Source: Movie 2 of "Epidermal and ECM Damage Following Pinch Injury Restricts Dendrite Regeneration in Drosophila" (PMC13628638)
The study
The authors set up a pinch injury for living, isoflurane-anaesthetised third-instar Drosophila larvae (about 96 h after egg lay), to injure sensory neuron dendrites together with the tissue around them, and compare it with cutting dendrites by two-photon laser.

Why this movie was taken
It is a methods demonstration, a closer view of the technique also shown in Movie 1. It appears to be reflected-light video through a dissecting microscope; no fluorescent marker is being shown and the genotype is not stated. Single panel: the pale larva runs vertically and the two metallic tines of a pair of blunted #5 forceps enter from the right. In the protocol, the larva lies on an agarose pad, rolled about 45°, and the sides of the tines (not the tips) are aligned with the anterior side of abdominal hemisegment 4 and the posterior side of hemisegment 5. The protocol calls for minimal pressure and a 10 s hold. No clock or scale bar is visible in the frames seen; frame interval and playback speed are not stated.

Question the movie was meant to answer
How are the forceps placed and moved to make the injury, and how does the larval body respond to the handling?

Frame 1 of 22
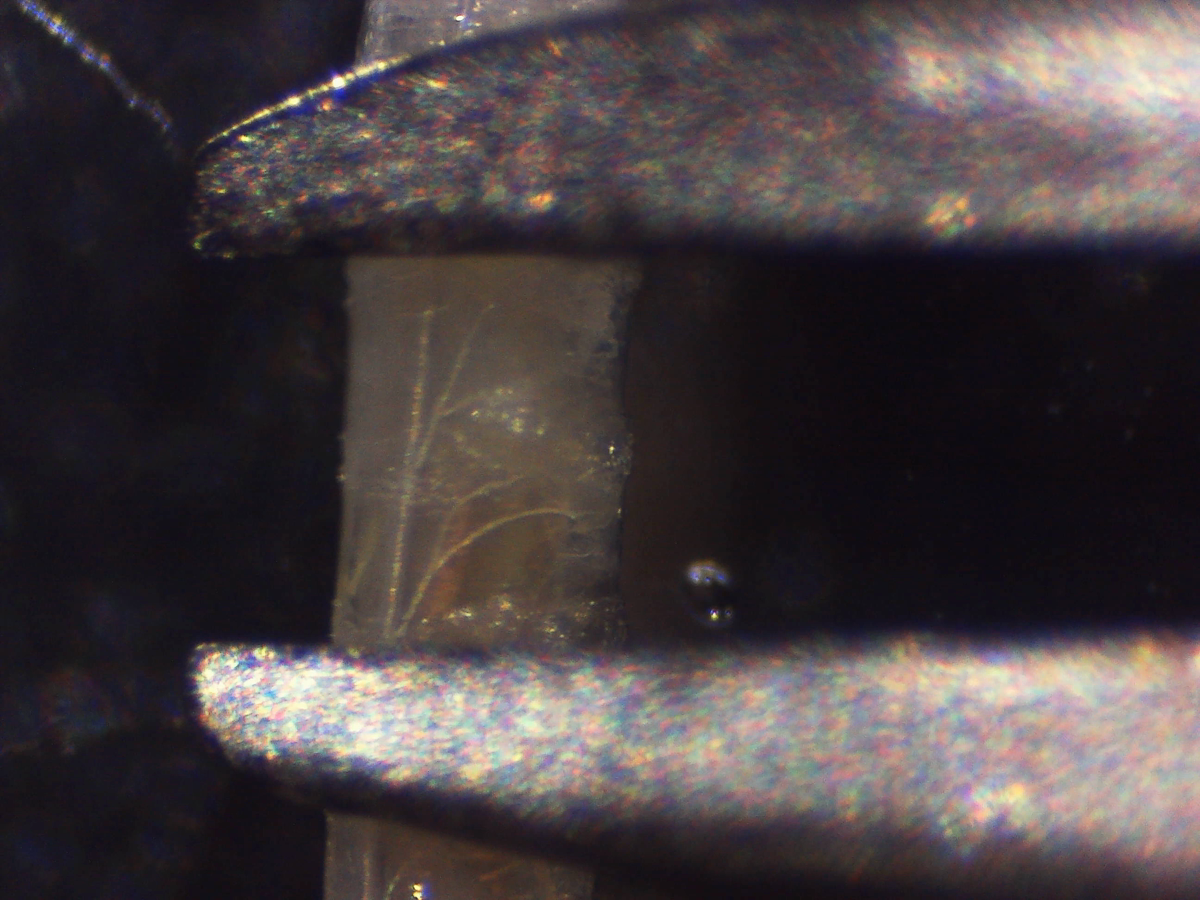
The larva is a soft, fluid-filled tube whose body wall carries the cells this injury targets. Beneath a flexible cuticle lies a single layer of epidermis, and sensory neurons spread their dendrites between that epidermis and the body-wall muscles. Muscle tension acting on pressurised haemolymph gives the body its shape, so squeezing one stretch displaces fluid and bends the wall. In an awake larva, a harsh pinch would excite nociceptive neurons and trigger rolling; isoflurane should suppress that response, though one frame cannot show how deeply.

None of the neurons or epidermal cells can be resolved here. What stands out is the tracheal system, whose air-filled tubes reflect light through the translucent wall: a long, nearly straight tube, probably a dorsal trunk, runs along the body axis and finer branches curve off across the flank. Darker material deeper inside is probably gut.

The exposed wall is not yet compressed: the flanks run nearly parallel, no fold is raised and the tracheae have no kink. The flank nearer the forceps' base already has a small bump, probably at a segment boundary, and a few faint transverse creases, so slack cuticle there precedes the squeeze. The tines lie across the body, well apart, bracketing what the protocol identifies as hemisegments A4 and A5. Closing them should gather this wall into a fold, loading cuticle, epidermis and dendrites together, whereas a laser cut aims at dendrites alone.

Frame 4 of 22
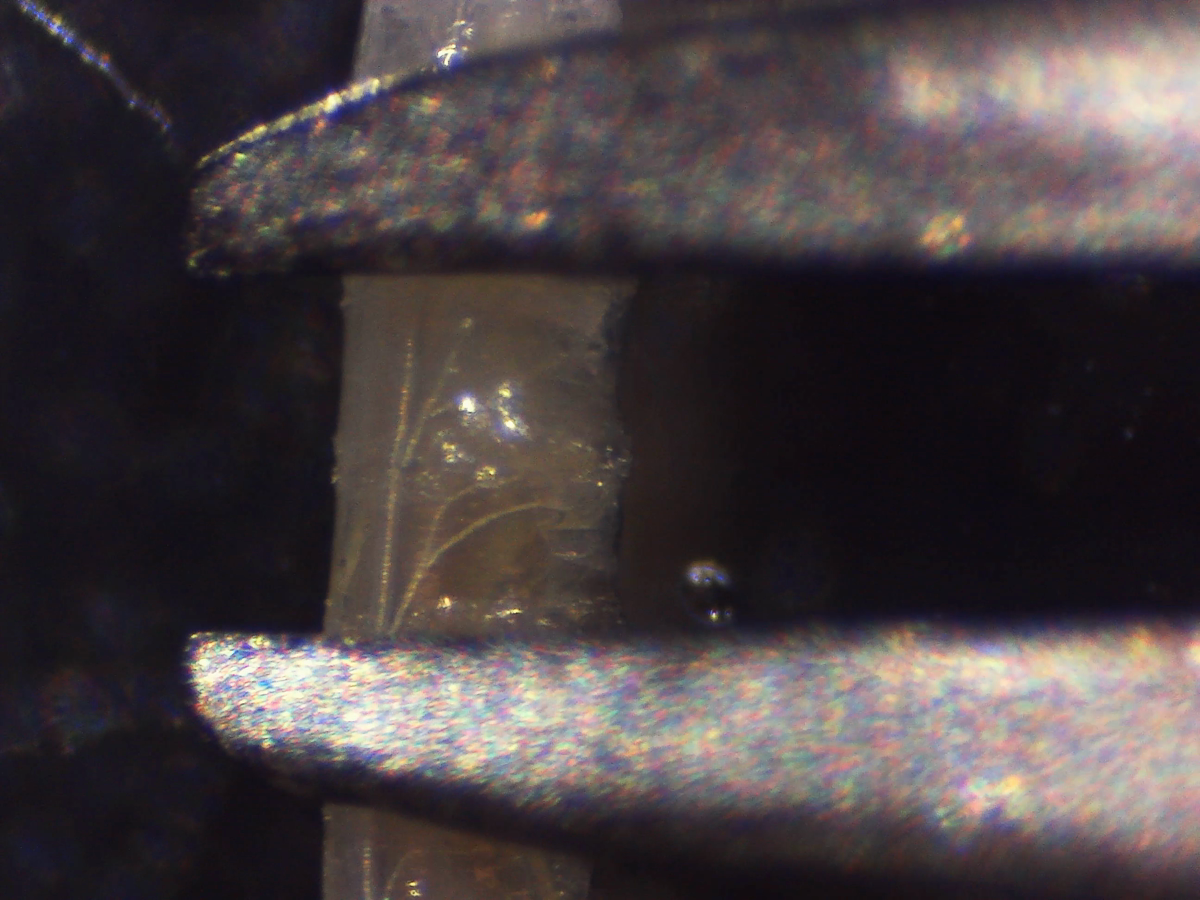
The larval body wall is beginning to take load as the tines close, and it responds as a passive, pressurised sleeve. The gap over the target segments narrows by about 7%, almost all of it late in this interval. The faint glints already on the middle of the flank brighten strongly, which suggests the cuticle is bowing or puckering enough to reflect the lamp differently. This could be slight early buckling along the body axis, but the body outline keeps its width.

The tracheae shift slightly more than the body outline, as expected if the larva is rolling a little under the tines or the wall is sliding over deeper tissue. They remain smooth and continuous, and no distinct fold has risen, so severe local compression is not yet evident.

No peristaltic wave or escape roll is visible, consistent with effective anaesthesia, although this contact may be too gentle to provoke nociceptors. Dendrite damage cannot be judged here.

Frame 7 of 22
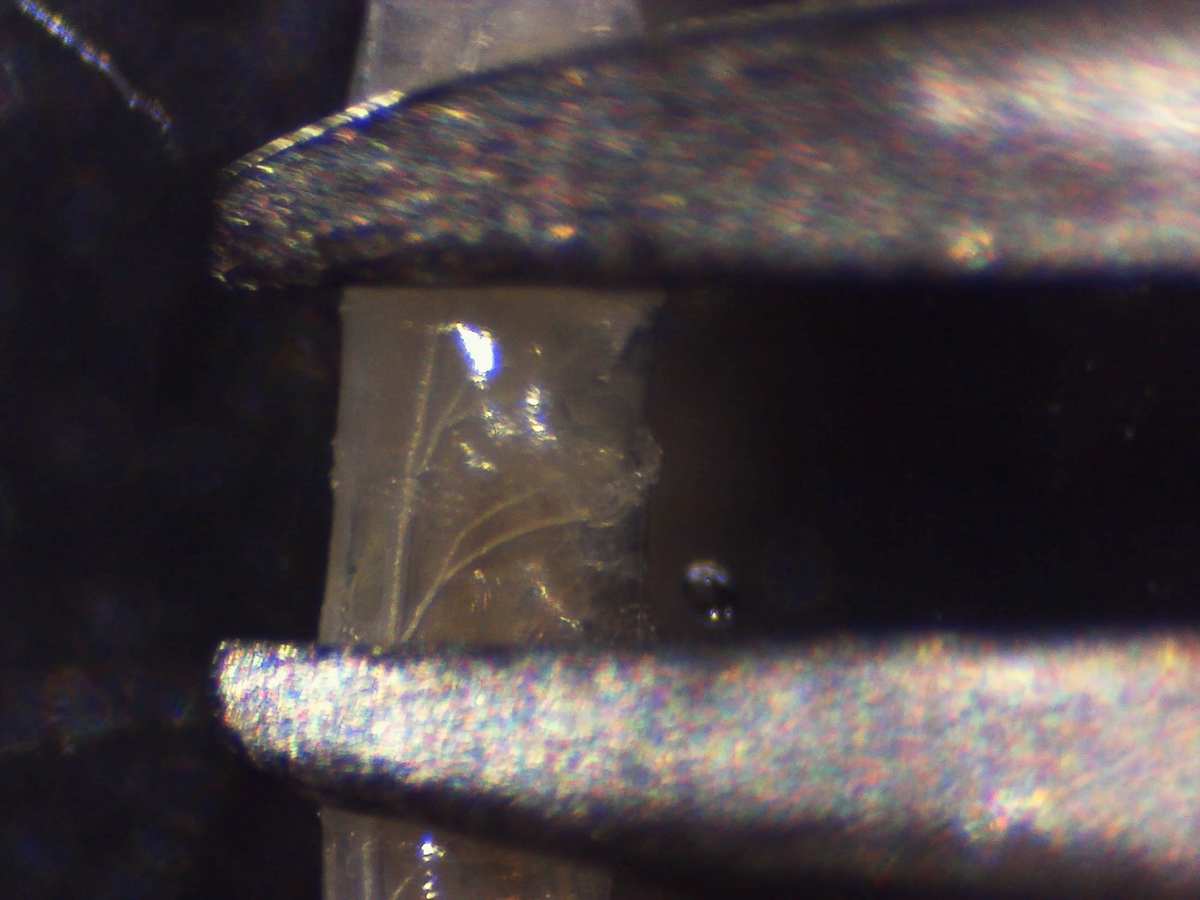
The body wall first springs partly back, then yields sideways rather than being gathered into a fold. When the tines briefly reopen, the gap regains about half of what it had lost, the dorsal trunk returns almost to its starting place and the glints dim again. That reversal shows that the first contact deformed the wall elastically, or merely rolled it, without a lasting crease.

The tines then close to about the earlier spacing and slide a little back across the larva. The exposed trunk broadens by about a tenth, mostly late in the interval, as the flank nearer the forceps' base spreads outward while the opposite flank barely moves. By the end the dorsal trunk and its branches have shifted the same way, away from that quieter flank. This fits a soft, fluid-filled tube being flattened and partly rolled by downward contact, with haemolymph displaced into the looser flank; a top view cannot separate the two.

The spreading flank looks more scalloped, probably slack cuticle bulging near a segment boundary. The tracheae stay continuous and unkinked, so there is no sign yet of crushing. I see no muscle-driven contraction or completed roll; the body's movement tracks the handling.

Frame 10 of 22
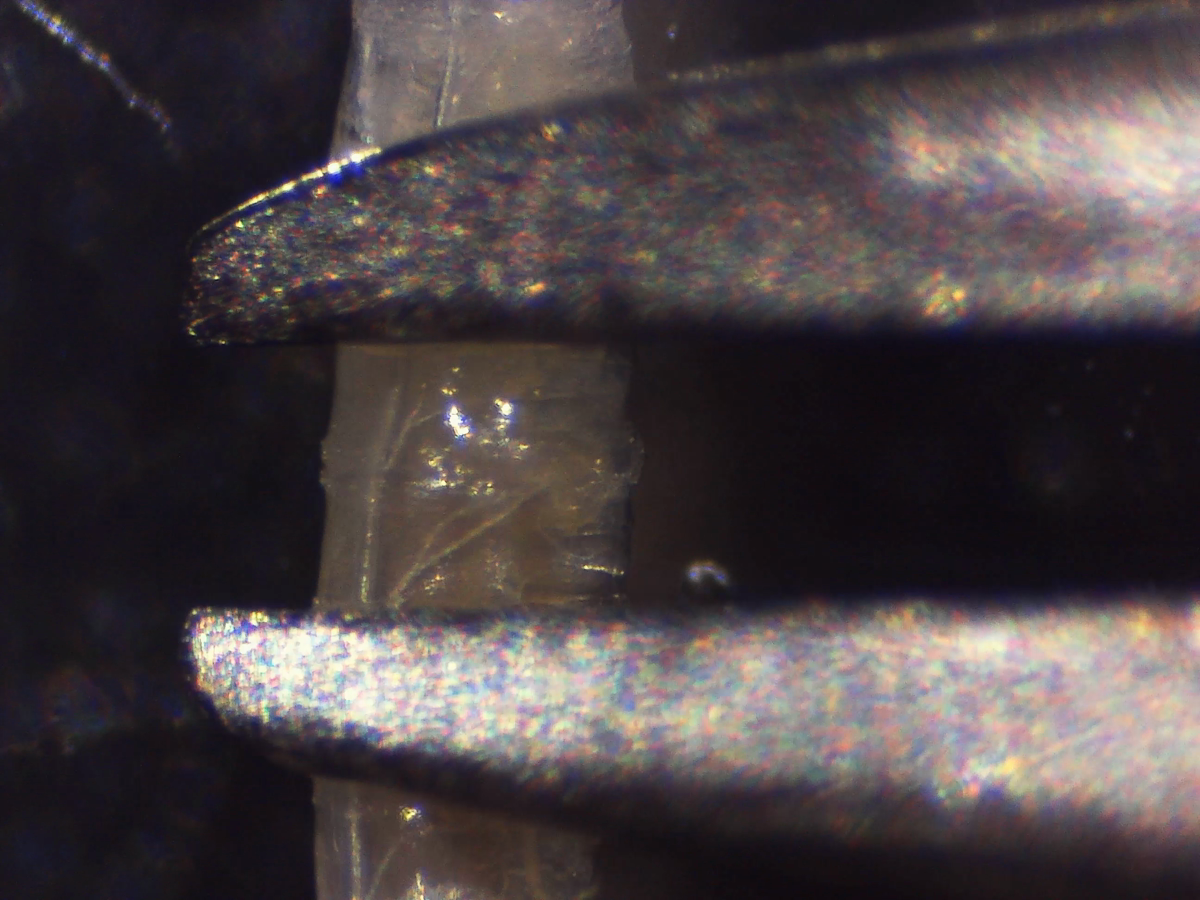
The body wall is now being shortened along its long axis, the start of a real pinch. The gap over the target segments closes by about a quarter, slowly at first and then faster, and transverse creases that were faint on the flank nearer the forceps' base multiply and sharpen. Creases across the axis are what a thin cuticle should form when pushed end to end, so buckling now has better support than the glints gave it. Epidermis and dendrites are probably folding with the cuticle, though neither is resolved.

Not all the narrowing is compression: more trunk is uncovered beyond one tine, and the tracheal convergence slips beneath the other, so the metal also slides over the wall. The sideways spread grows a little further at first and then partly recedes while the gap is still closing, favouring a reversible roll or local bulge over sustained flattening.

The visible tracheae remain continuous, without sharp kinks, and no tall fold has risen. I see no escape roll or peristaltic wave as the load increases, consistent with anaesthesia.

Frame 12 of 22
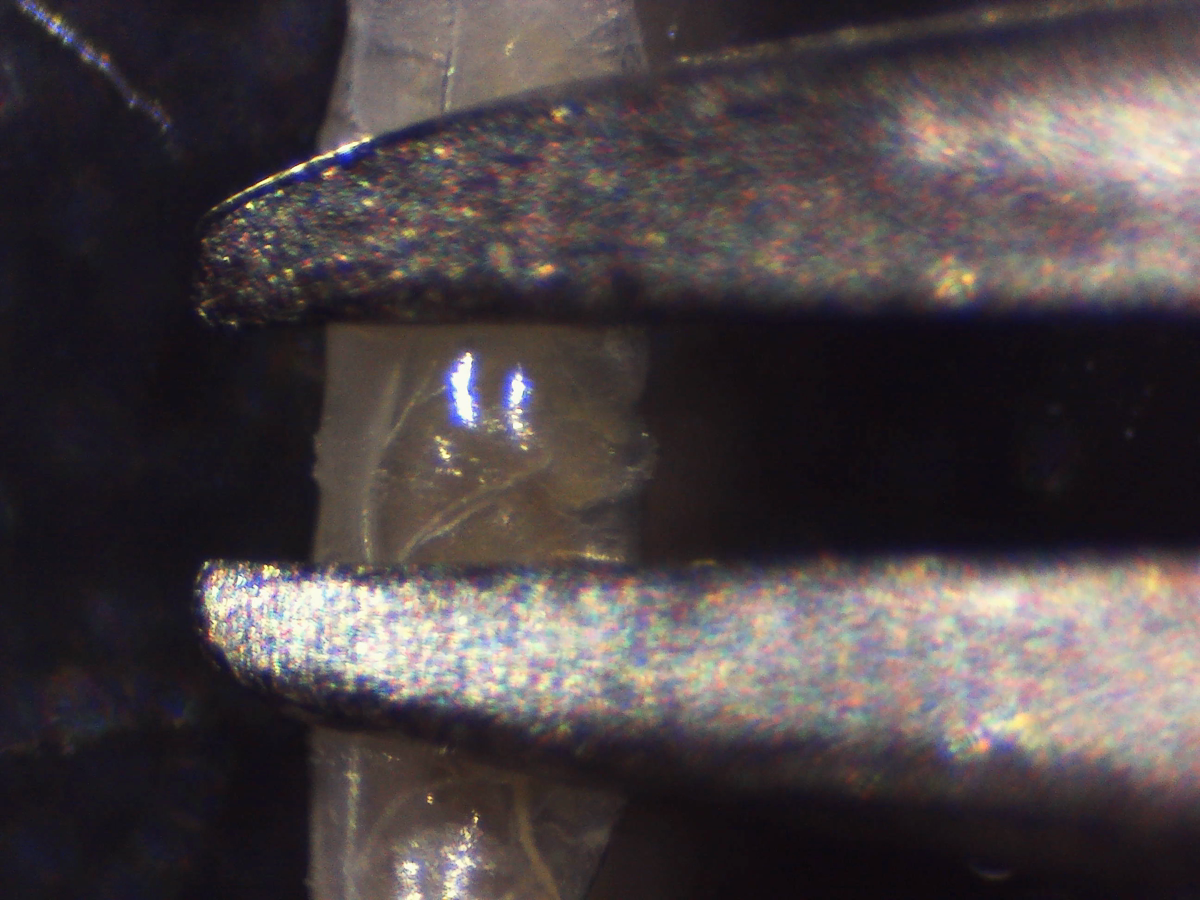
The body wall shortens further and now swells outward. At first both tines shift together along the larva, and then the gap closes by about a tenth. The tracheal branches next to the more mobile tine travel partway with it, while the scalloped flank midway barely moves. That graded displacement means tissue is being squeezed along its axis, although a flank crease nearly disappears beneath the metal, so some sliding continues.

The pinched stretch widens slightly, mainly on the flank nearer the forceps' base, where fine creases give way to a rounded bulge with a dark notch. Scattered glints merge into smooth streaks, suggesting a more evenly convex cuticle. Haemolymph trapped between the tines is probably inflating the wall, although some rolling could contribute.

The dorsal trunk bows gently but stays continuous; its spirally ridged lining (known from other work) would resist collapse, so intact tracheae do not prove that dendrites are unharmed. No escape movement is evident.

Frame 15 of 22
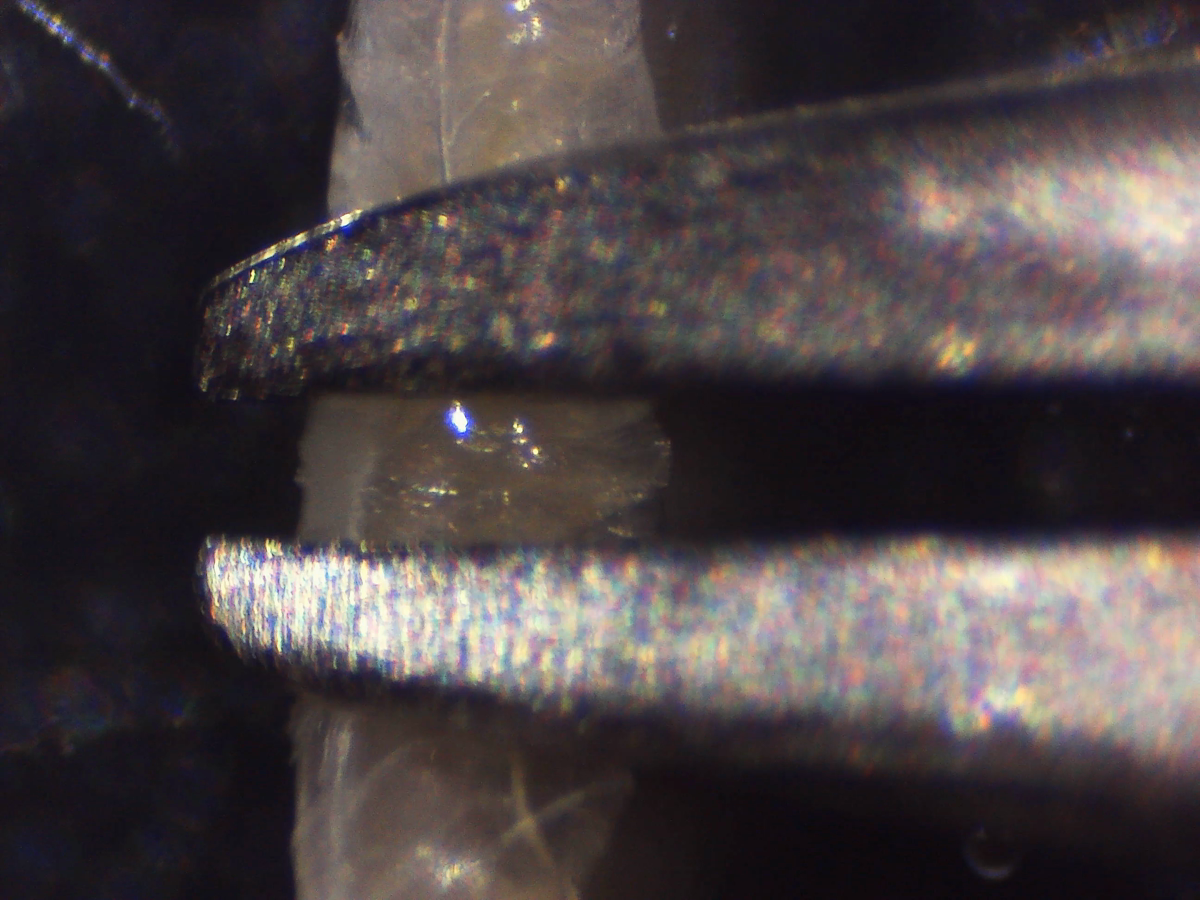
The body wall takes its largest shortening so far and gives way in width on both sides. The gap loses more than a third of its length, most of it in an early fast step driven mainly by one tine, then closes more slowly. The trapped stretch widens by about a tenth. Unlike before, both flanks spread by similar amounts, which favours displaced haemolymph and soft tissue over rolling.

The smooth streaks shrink and scatter among small transverse creases, so the cuticle is wrinkling as well as bulging. Epidermis and the dendrites against it are probably being folded, but are not resolved. The diagonal tracheal branch and the pinched part of the trunk become hard to follow; sliding under the metal, creasing or lost focus could explain this, so collapse is not shown.

Wall beyond both tines also broadens slightly, perhaps from fluid pushed into neighbouring segments, and tracheae there stay continuous. Newly uncovered wall shows that sliding continues. No escape roll or peristalsis is evident despite the heavier load, consistent with anaesthesia.

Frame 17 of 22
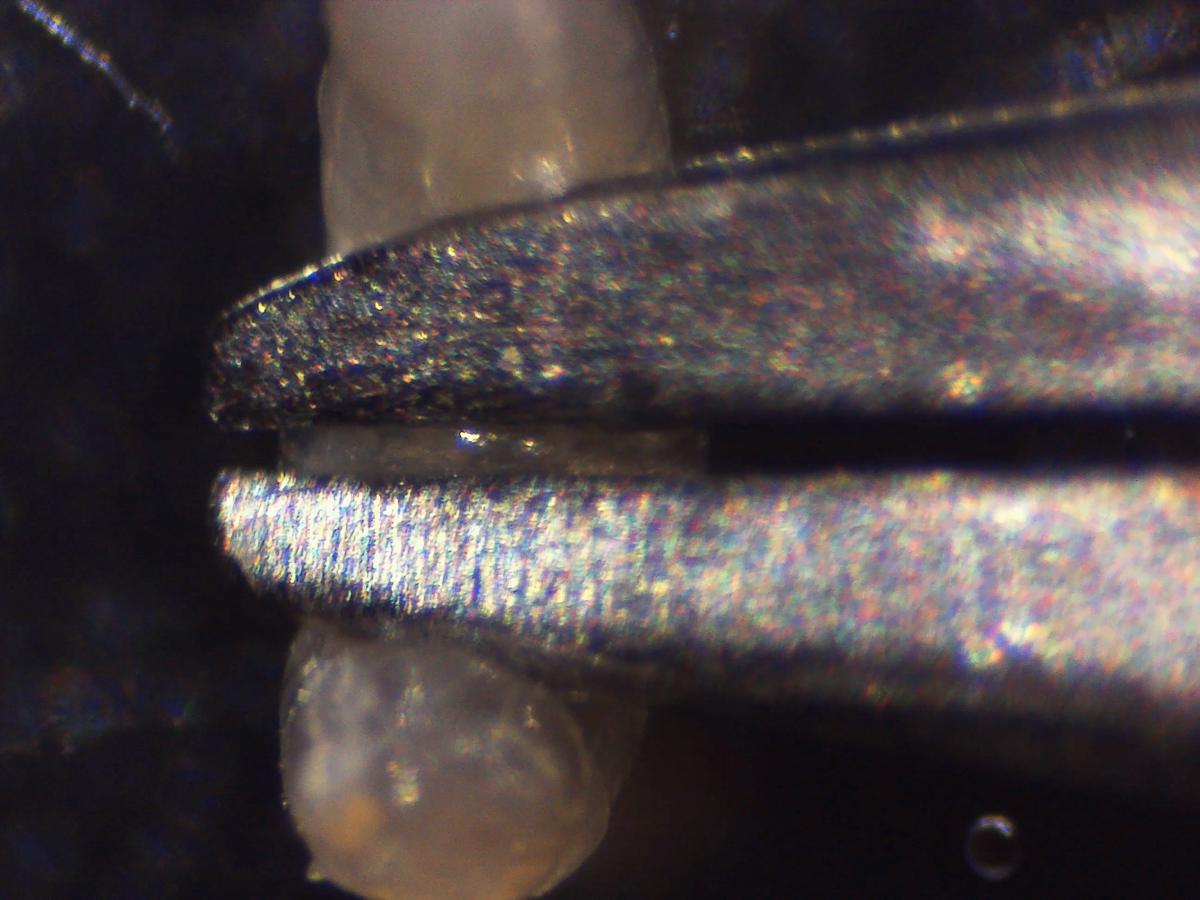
The body wall is now clamped into a narrow strip, and the body on both sides rounds up around it. The gap shrinks by about 15% at first, then loses more than half of its remaining length in a single step. The trapped tissue widens by roughly 15% over the interval, so it is flattening as well as folding. Cuticle, epidermis and dendrites there are probably under their highest load so far, but tearing cannot be seen.

In that fast step the larva's tail end comes into view as a blunt dome, drawn toward the tines and probably tilted. Its orange patch, at the end of a whitish tube, is probably a posterior spiracle, the external opening of a dorsal trunk, so the head lies beyond the other tine.

On both sides the outline becomes smoother and rounder and slightly broader near the metal, and opaque contents fill most of the width, leaving only a clear margin. Displaced haemolymph, fat body and gut could all be filling these segments. On the head side the dorsal trunk and its branches fade from view; opaque contents, tilting or lost focus could explain this without rupture.

A brief muscle contraction cannot be excluded, but the shape change coincides with closure, so passive hydraulics suffices. No leaked fluid is evident.

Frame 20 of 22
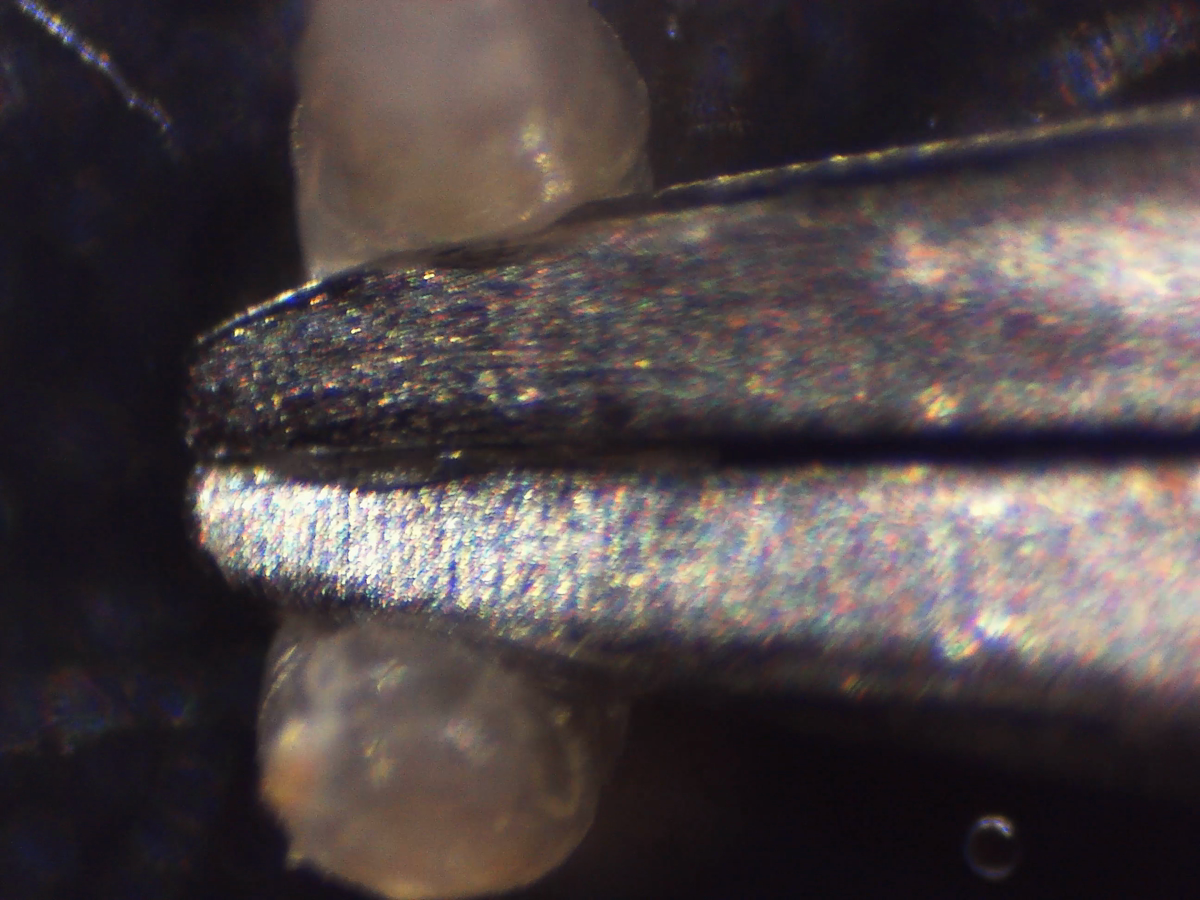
The pinched body wall is squeezed into a sliver, and the larva now seems firmly gripped. The gap shrinks slightly at first; then the tines and the body on both sides shift sideways together by similar amounts, with little of the earlier sliding. Only afterwards does the gap close sharply, leaving a thin, shadowed strip. Epidermis and dendrites there are probably trapped in tightly apposed folds, though neither pressure nor damage can be read from this view.

The tail end rolls and tilts early in the interval. Its orange patch, probably a posterior spiracle, swings to the edge of the flank farther from the forceps' base, moving several times farther than the tail's outline does. If the tail is roughly cylindrical, this is a roll of about 20°. A curved tube, probably the other dorsal trunk or a large branch, becomes clearer on the opposite flank. Such a roll favours turning over rupture as a reason for tracheae to pass out of sight.

The head-side segment beyond the other tine rounds into a shoulder that narrows at the metal, consistent with haemolymph and soft organs held behind a constriction.

No leak, peristalsis or escape roll is evident; the body's rotation accompanies handling and needs no muscle activity.

